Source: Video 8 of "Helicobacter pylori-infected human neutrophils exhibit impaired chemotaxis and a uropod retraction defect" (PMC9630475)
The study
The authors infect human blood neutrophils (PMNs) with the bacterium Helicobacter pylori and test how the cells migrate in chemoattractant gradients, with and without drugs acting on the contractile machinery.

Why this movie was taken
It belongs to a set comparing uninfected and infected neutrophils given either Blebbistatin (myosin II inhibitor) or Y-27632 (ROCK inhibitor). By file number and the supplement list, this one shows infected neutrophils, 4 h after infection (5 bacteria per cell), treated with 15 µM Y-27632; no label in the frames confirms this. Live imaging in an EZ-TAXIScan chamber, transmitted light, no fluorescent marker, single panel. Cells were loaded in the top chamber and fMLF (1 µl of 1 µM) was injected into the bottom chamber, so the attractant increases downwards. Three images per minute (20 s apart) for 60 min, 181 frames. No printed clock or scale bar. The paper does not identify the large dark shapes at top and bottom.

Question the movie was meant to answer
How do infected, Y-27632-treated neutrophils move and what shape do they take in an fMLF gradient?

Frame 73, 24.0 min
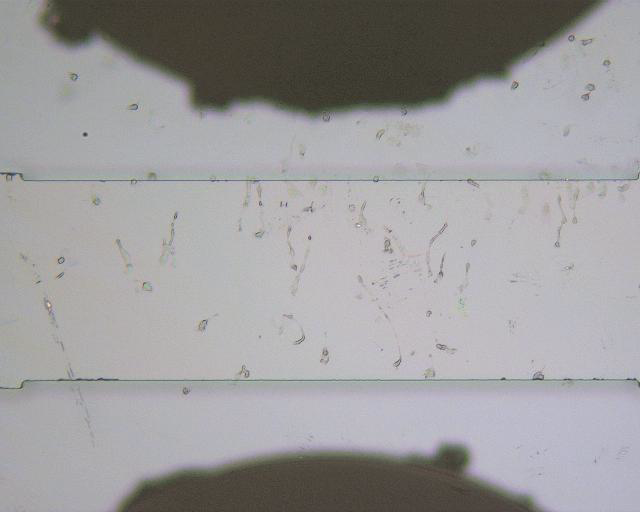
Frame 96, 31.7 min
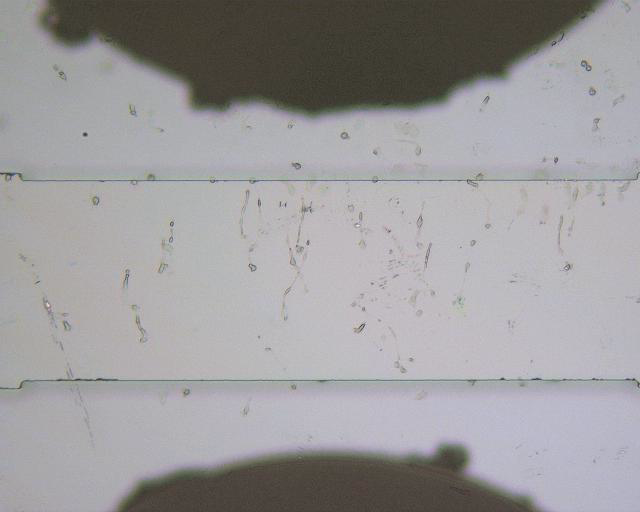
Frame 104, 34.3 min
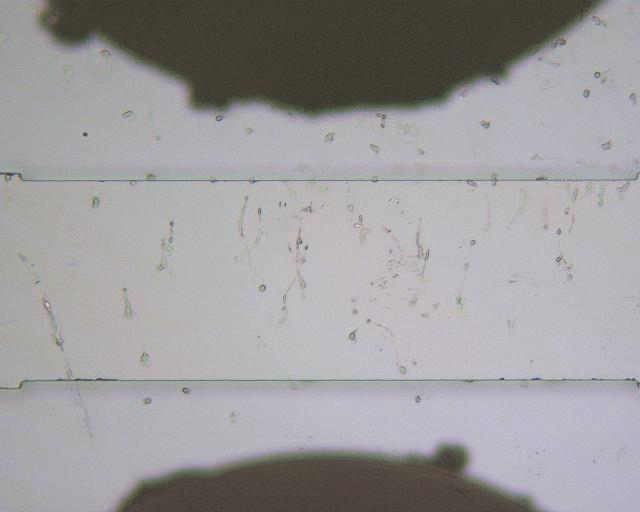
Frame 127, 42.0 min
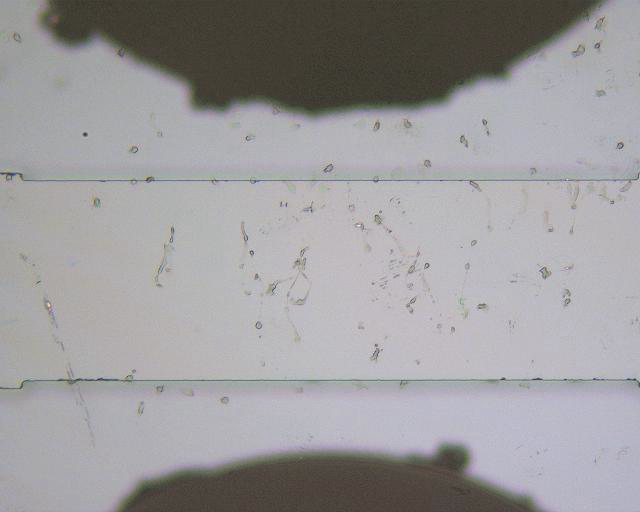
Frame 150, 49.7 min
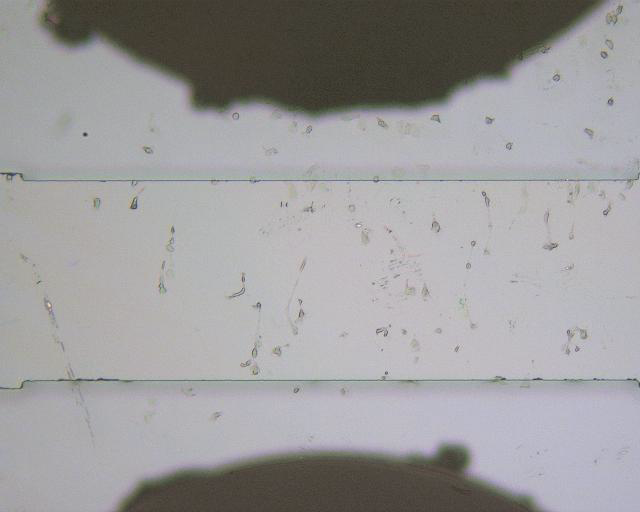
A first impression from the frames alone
A leading neutrophil is pulled back down the gradient until its front and rear meet. Seen: by about 24 min this cell's body is near the far edge with a long thin strand behind it. The strand becomes beaded and faint by about 31 min. Between 37 and 41 min the body moves back from the edge by about a seventh of the terrace, the rear knob comes forward by a similar amount, and the small bodies end up side by side. Known: ROCK and myosin II normally release the rear, and membrane tethers and cortex store tension. Inference: a strand that looks broken was still continuous and load-bearing, and its tension exceeded the front's grip. A front losing ground in an attractant gradient because of its own tail is a force balance that is rarely seen directly. Beading may be a pearling-type instability of a thinly supported tube rather than fragmentation.

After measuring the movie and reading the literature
A stretched neutrophil's front retracts to its tail
One drug-treated white blood cell that had crawled to the attractant side with a long tail behind it shortened until front and tail met and then crawled forward again; two other movies with the same drug each show one similar event, but whether tail tension caused it was not tested.

What could not be tested comes first: the movie has no force or membrane marker, nothing was cut, and the untreated uninfected movies were not opened. Tail tension as the cause, and the need for the drug, are therefore inference.

Neutrophils normally release their rear as they crawl. The source paper reports that infection and both drugs leave cells elongated, and that elongated Y-27632 cells are nearly all dumbbells, some ruffling at both ends.

The event is real, in one cell. The body reaches the attractant-side edge at frames 106-112, and the same body is seen at every frame. Its centroid moves back 27 px, one seventh of the terrace, between frames 111 and 124, while the knob comes 21 px forward and the strand shortens from 66 to 12 px. Drift is far smaller. Of 51 tracked segments near the edge in this movie, only this one retreated by 12 px or more.

Three measurements bear on the mechanism. Knob and beads slide forward from about frame 93. The strand can be traced through frame 120, and its bow falls from 12.5 to about 5 px by frame 118: it straightened before the front gave way, as a tightening strand would. But the return accelerates, from 0.9 to 4.4 px per frame, unlike a released spring, and its speed is within the crawling range. Crawling back is therefore not excluded; untailed cells also turn back at the edge in Videos 2 and 7. After meeting, a body crawls to the edge again.

In five other movies I found two clear parallels, one each in Video 7 (uninfected) and Video 12 (infected), both with Y-27632, and one partial case in Video 11. Of 11 edge retreats across six movies, 3 were clearly tail-linked. In Video 7 the old rear becomes the new front while the old front is drawn back. Infection is not required. None was found in Video 2 or Video 6, but one event per movie is too few to compare treatments.

The best reading is a two-ended, continuous cell whose front fails at the edge and retracts through its tail (65%); tail tension beating the front's grip is about 35%. The nearest opened paper shows stretched HL-60 fronts losing, retracting fully and protruding again. What is left as new is the setting: an unreleased tail under ROCK inhibitor on an open terrace. Pearling cannot be judged here.

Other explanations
1. Active reversal, the front turning and crawling back along its tail (25%). For: speed in crawling range; faint broad area at 122-123; untailed cells do reverse at the edge in Videos 2 and 7. Against: strand and beads move and straighten first, both ends converge, the cell goes down again at once.
2. Different cell or detached fragment (3%). Against: continuous at every frame.
3. Several touching cells or fragments, the "rear knob" partly another small body (10%). For: a second body joins the knob by 113, a blob appears at 121. Against: the strand is traceable from knob to body through 120.
4. Edge effect (loss of confinement or gradient) as trigger. For: all three clear events begin at or past the edge. Against: 50 of 51 main-movie edge segments did not retreat. The later edge search looked only there, so it does not add independent support.
5. Drift, focus or splice (<2%).

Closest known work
Nearest opened: PMC10150694 (by keyword): HL-60 cells in bifurcating channels; stretching correlates with weakening of front signalling, the losing front retracts, and most complete retraction before protruding again. Same: stretched front fails, retracts fully, then protrudes. Left as new: the competitor is an unreleased rear under ROCK inhibitor on an open terrace, with a long beaded strand, in primary human neutrophils.
PMC9630475 (source, opened): dumbbell Y-27632 cells with one or two ruffling ends, fixed; no dynamics.
PMC3808352 (keyword search found no pull-back terms; abstract read): filamin-A-null neutrophils fail to retract the uropod. Same elongation; no front reversal found.
PMC4900667 and PMC6863396 (abstracts only): membrane tension limits neutrophil actin assembly; membrane tension governs rear retraction in matrix. Same principle, different event.

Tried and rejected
Elastic recoil: the return accelerates, only the last step slows. My first hand-marked arc/chord (1.00-1.03 from 112 on) used too few points and started too late; the traced strand shows more bow earlier, falling before the fast phase. Search at 18 px: only the reported case in the main movie, but it missed the Video 12 event, so it was lowered to 12 px (30 candidates in six movies) and restricted to the edge (11 retreats). Rejected by eye: turning or re-linked cells in Videos 2, 6 and 11, three untailed or merging cases in Video 7 including the image-border track, one untailed in Video 2 and one at the edge in Video 11. Two main-movie candidates (112-146) were tethered cells wavering.

